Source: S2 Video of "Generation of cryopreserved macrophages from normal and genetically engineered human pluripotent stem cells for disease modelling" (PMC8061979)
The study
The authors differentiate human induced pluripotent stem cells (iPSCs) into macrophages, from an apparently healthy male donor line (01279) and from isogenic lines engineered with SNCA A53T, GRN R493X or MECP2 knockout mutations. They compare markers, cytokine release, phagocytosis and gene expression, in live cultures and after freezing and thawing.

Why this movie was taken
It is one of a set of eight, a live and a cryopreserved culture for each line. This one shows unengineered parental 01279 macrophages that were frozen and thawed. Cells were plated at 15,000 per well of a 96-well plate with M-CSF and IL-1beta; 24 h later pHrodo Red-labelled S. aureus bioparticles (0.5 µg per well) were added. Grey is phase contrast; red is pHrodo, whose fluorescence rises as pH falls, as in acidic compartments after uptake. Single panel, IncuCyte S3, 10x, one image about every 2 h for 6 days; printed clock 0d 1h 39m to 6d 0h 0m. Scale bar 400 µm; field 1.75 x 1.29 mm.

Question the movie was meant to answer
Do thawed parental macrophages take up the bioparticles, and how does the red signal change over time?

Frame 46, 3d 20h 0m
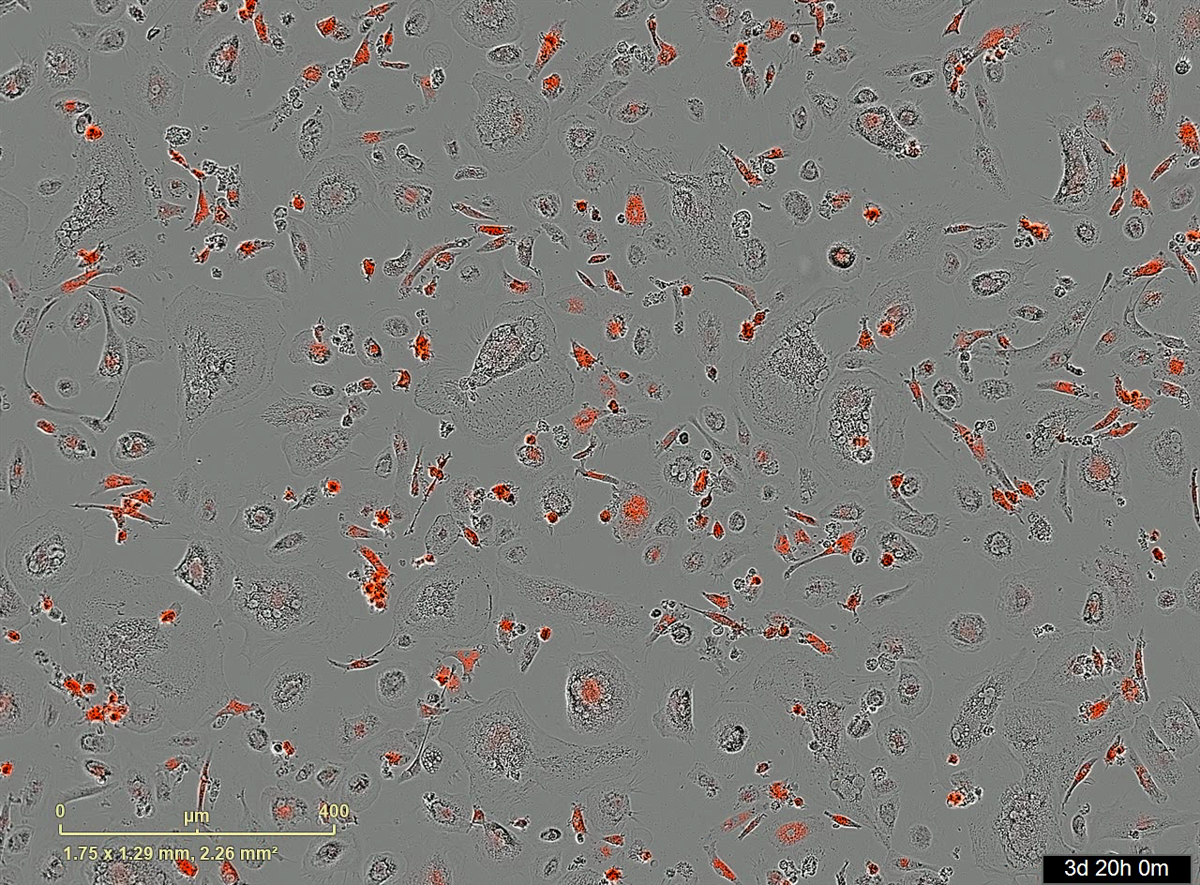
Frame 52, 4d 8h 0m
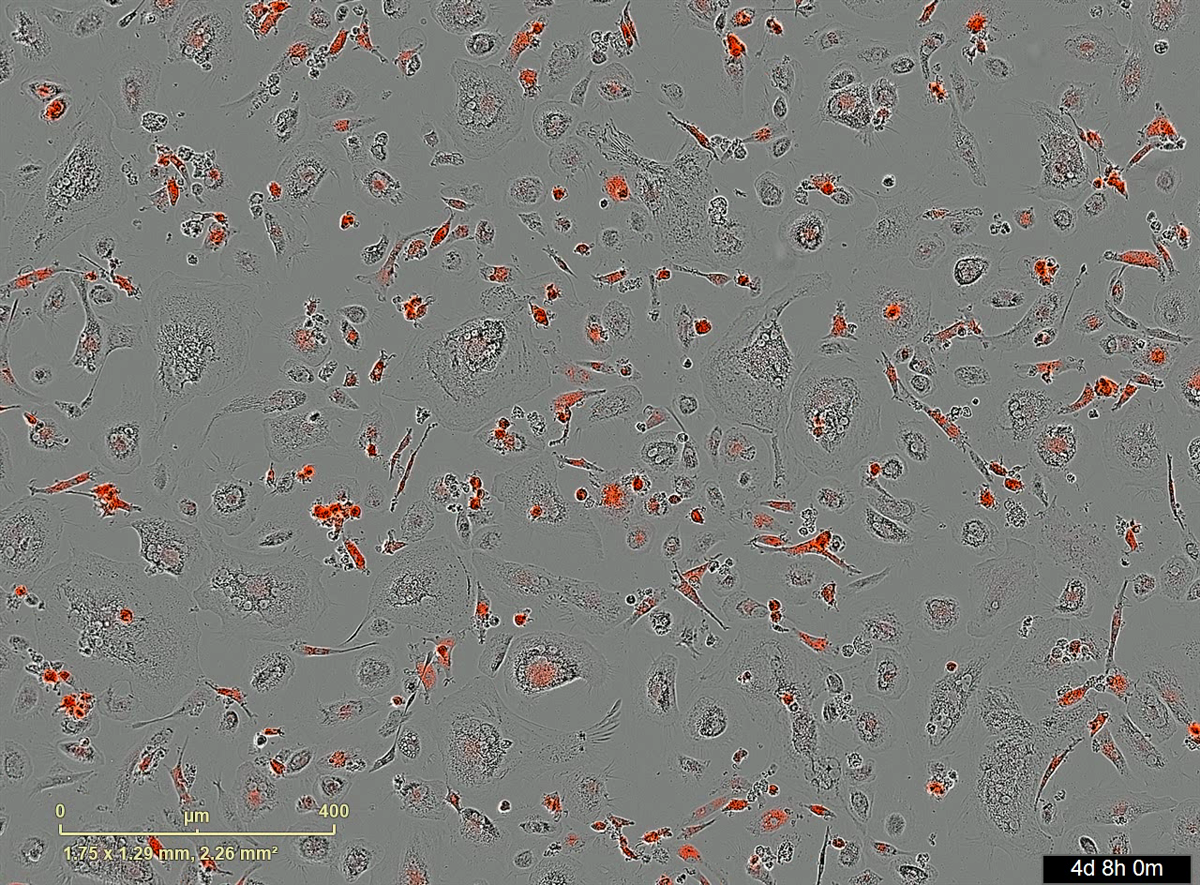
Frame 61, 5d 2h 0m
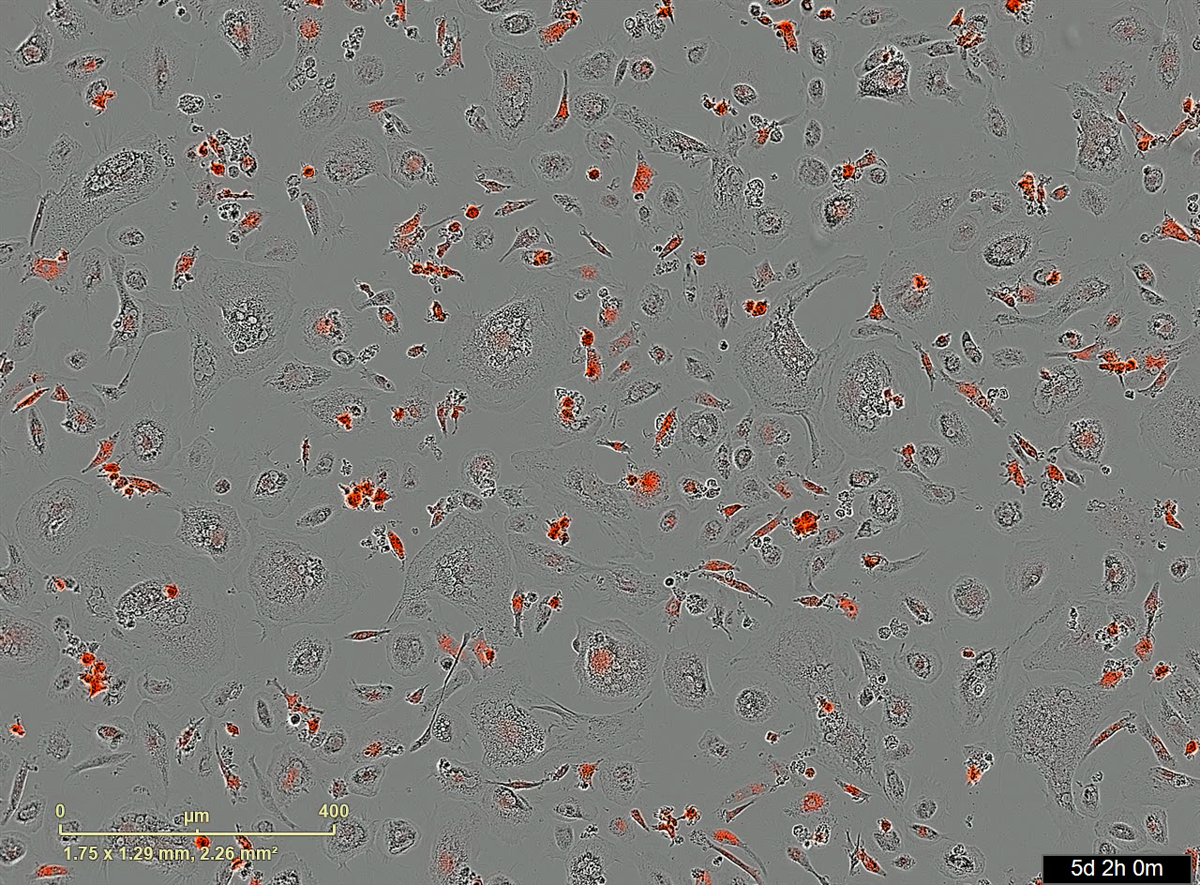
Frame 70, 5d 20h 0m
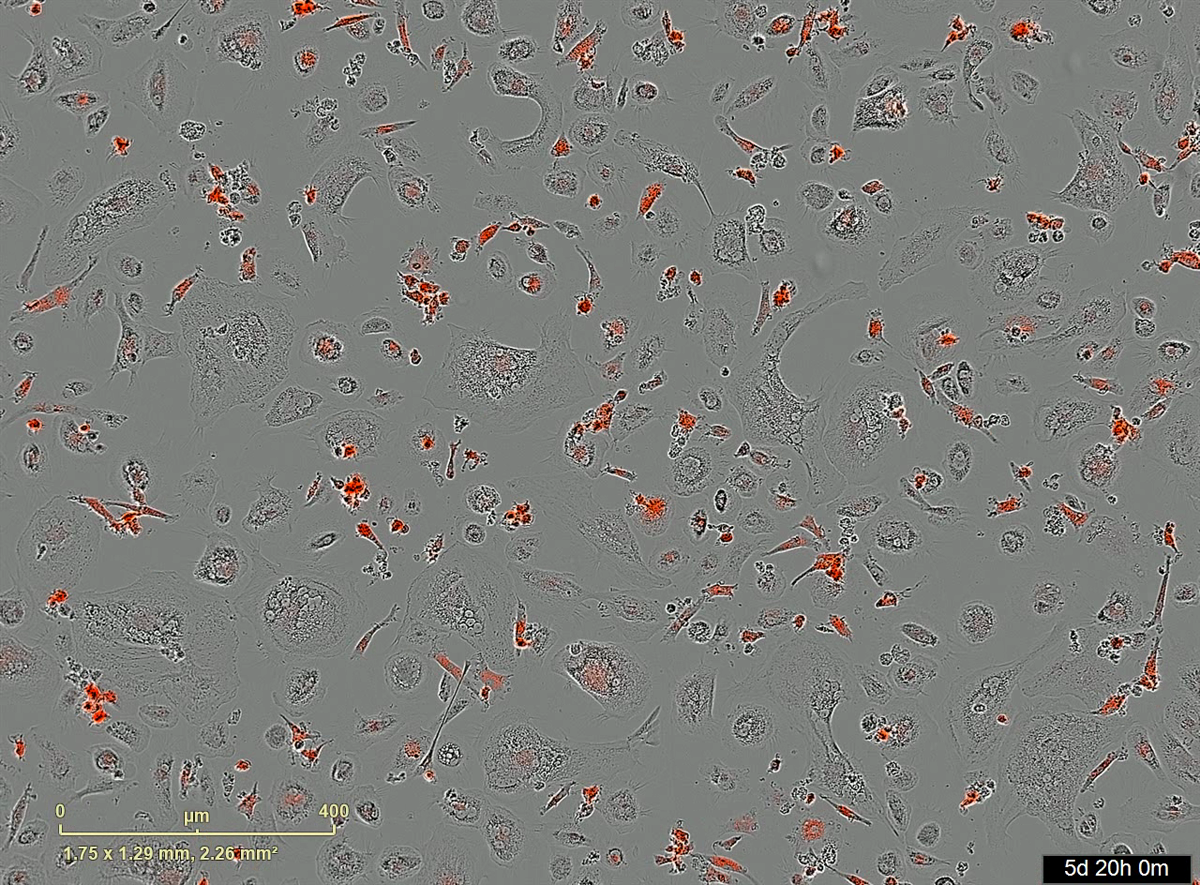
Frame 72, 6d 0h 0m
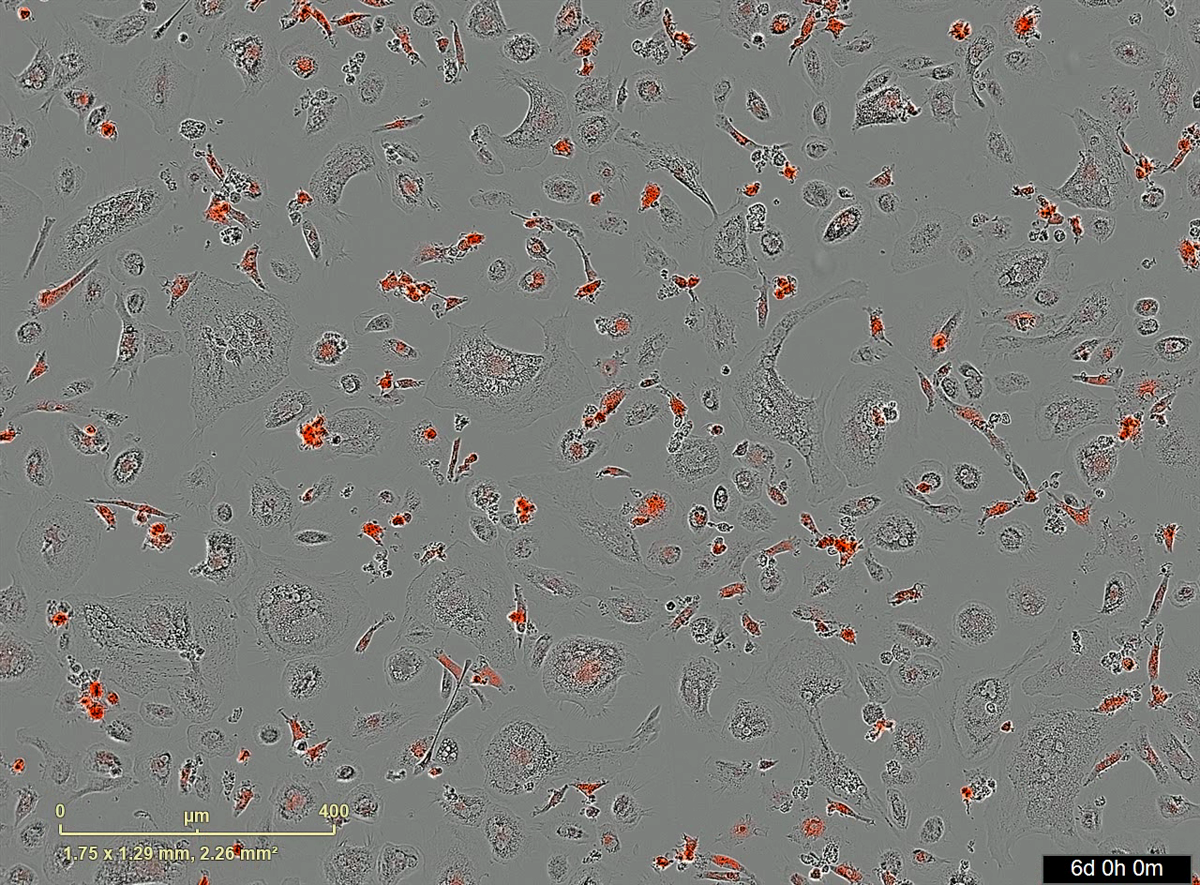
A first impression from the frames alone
A smooth, round, faintly pHrodo-positive body appears inside a broad cell after long contact with a small loaded cell. Seen: compact bright cells repeatedly touch this broad cell from about day 1, and one is at its lower edge at 3d 10h to 3d 14h. From 3d 20h the broad cell has more pHrodo in its interior. From about 4d 10h a single round, evenly tinted body is visible within it, and it stays recognisable to 6d as the cell changes shape. Known: macrophages engulf dying cells into large acidifying phagosomes. Inference: this could be engulfment of a loaded neighbour, which would pass acidic cargo between macrophages, or a large vacuole formed by fusion of cargo-bearing lysosomes. A loaded cell seen to the left at 3d 18h may be the same small cell leaving, so the link is unproven. The notes do not follow this cell.

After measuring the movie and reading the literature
Loaded small cell leaves; tinted centre already there
The faintly red round centre of this large macrophage was measurable from about 6 h, days before it was said to appear, and the small loaded cell that stayed beside it for over three days appears to move off whole, so that encounter does not look like swallowing.

The question was whether a broad, vacuole-rich macrophage swallowed a small neighbour already loaded with acidic bioparticles, leaving a round tinted body from 4d 10h. The limits come first: this is one cell; images are two hours apart; there is no nuclear, lysosomal or death marker; and bright cells lie close to it in 41 of 42 frames from 2 to 43, so no contact-free starting point exists.

The tinted region is real but is not new at 4d 10h. It can be measured in 45 of 49 frames from 4 to 52, and in the other four a bright cell masks it. Its outline looks most disc-like in phase around frames 53-63, by eye only, which probably drew the reader's attention. Its red signal is highest around frames 24-31 and lower at 3d 20h than just before, so the reported late gain is not there.

The small cell's behaviour answers the engulfment idea. A compact bright cell keeps close to the broad cell for some three days, overlaps it in frames 38-40, is at its edge in 41-43 and is clear of it at 44-45 with about its earlier area and signal. A matching object then lies by the loaded spindle group at frame 46. No bright object returns within 35 pixels in 29 of 29 later frames. The rider on the neighbouring giant is a separate, larger object.

What remains open is the origin of the tinted cargo. Bright red lay over or in the cell at frames 2-3, and the movie cannot tell an overlying cell from early uptake. Red in the patch rose about 1.7-fold during contact while the small cell dimmed for a time. Bite-wise transfer is therefore possible, but the small cell brightened again, the patch had been as bright at frames 4-6, and one cell with no bright neighbour attached in the frames viewed rose similarly. The patch also faded more than the field as a whole, which I cannot explain.

The simplest account is the cell's own acidic cargo held near its centre. Seven of nine isolated broad cells judged at frame 28 had a faint central red patch and two did not; two giants in the A53T cryopreserved movie have it strongly. Whether these cells are multinucleate is untested.

The paper's Fig 5 and S4 Fig plot only total red per image, and the passages read mention no such cell. Uptake of dead loaded macrophages and rings of nuclei in giant cells are known. The finding as stated does not stand.

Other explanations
1. Engulfment of the small loaded cell at frames 38-43, the reader's idea: about 3%. Against: 1 of 1 such cell followed is seen clear of the broad cell afterwards with about its earlier area and signal. Limit: 2 h gaps, identity inferred. 2. Cargo or a cell taken up before frame 4, or early fusion of lysosomes into one vacuole: about 15%. For: bright red over the cell at frames 2-3 and several bright objects within 35 px then; round even outline. Against: bright objects overlying the cell later separate as whole cells (frames 8-9); nothing resolves frames 2-3. 3. Piecemeal cargo transfer during contact: about 5%. For: patch rises from 4.7-5.6k (13-17) to 7.3-9.8k (24-31), ratio 1.72, third highest of the first 13 listed tracks (those of 68 or more frames; the others 0.93-2.59), while the small cell drops from 7.5-8.9k to 5.1-7.6k. Against: the small cell reads 5.9-8.1k in 32-38; the patch was 7.3-8.9k at 4-6; a track at (975,605) rose 1.64 with no bright cell attached in the frames viewed. 4. Display or JPEG colour blocks as the whole cause: about 2%; they square off the edges. Remaining few per cent: other.

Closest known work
PMC5319838 (passages read), nearest to the reader's claim: human macrophages take in dead Mtb-loaded macrophages in time-lapse, with pHrodo falling at death; here the loaded cell leaves and no death is shown. PMC9986822 (passages read), nearest to my explanation: Langhans-type giant cells with a ring of nuclei at the border, and raised lysosomal acidification genes in giant cells; no pHrodo map in the passages. PMC10681980 (passages read): centrosome clustering and juxtanuclear Lamp1 in osteoclasts. PMC5012892 (passages read): the IncuCyte pHrodo assay, signal lost without V-ATPase activity. PMC4786427 (not opened, abstract): bacterial transfer to macrophages by trogocytosis. Left as new: nothing supported; only one small cell's three-day stay beside one large cell, not searched for as such.

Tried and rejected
Engulfment at 38-43, a new body at 4d 10h and a late pHrodo gain were each tested and not supported. My first draft said the patch predated contact; a check shows bright objects near from frame 2, so that was withdrawn. Automated comparison tracks swap cells and serve only as rough background. The automated broad-cell count missed the target and merged neighbours, so only nine clear cells were used. Checks differ in selection and drift handling, so intensities are compared within a call.

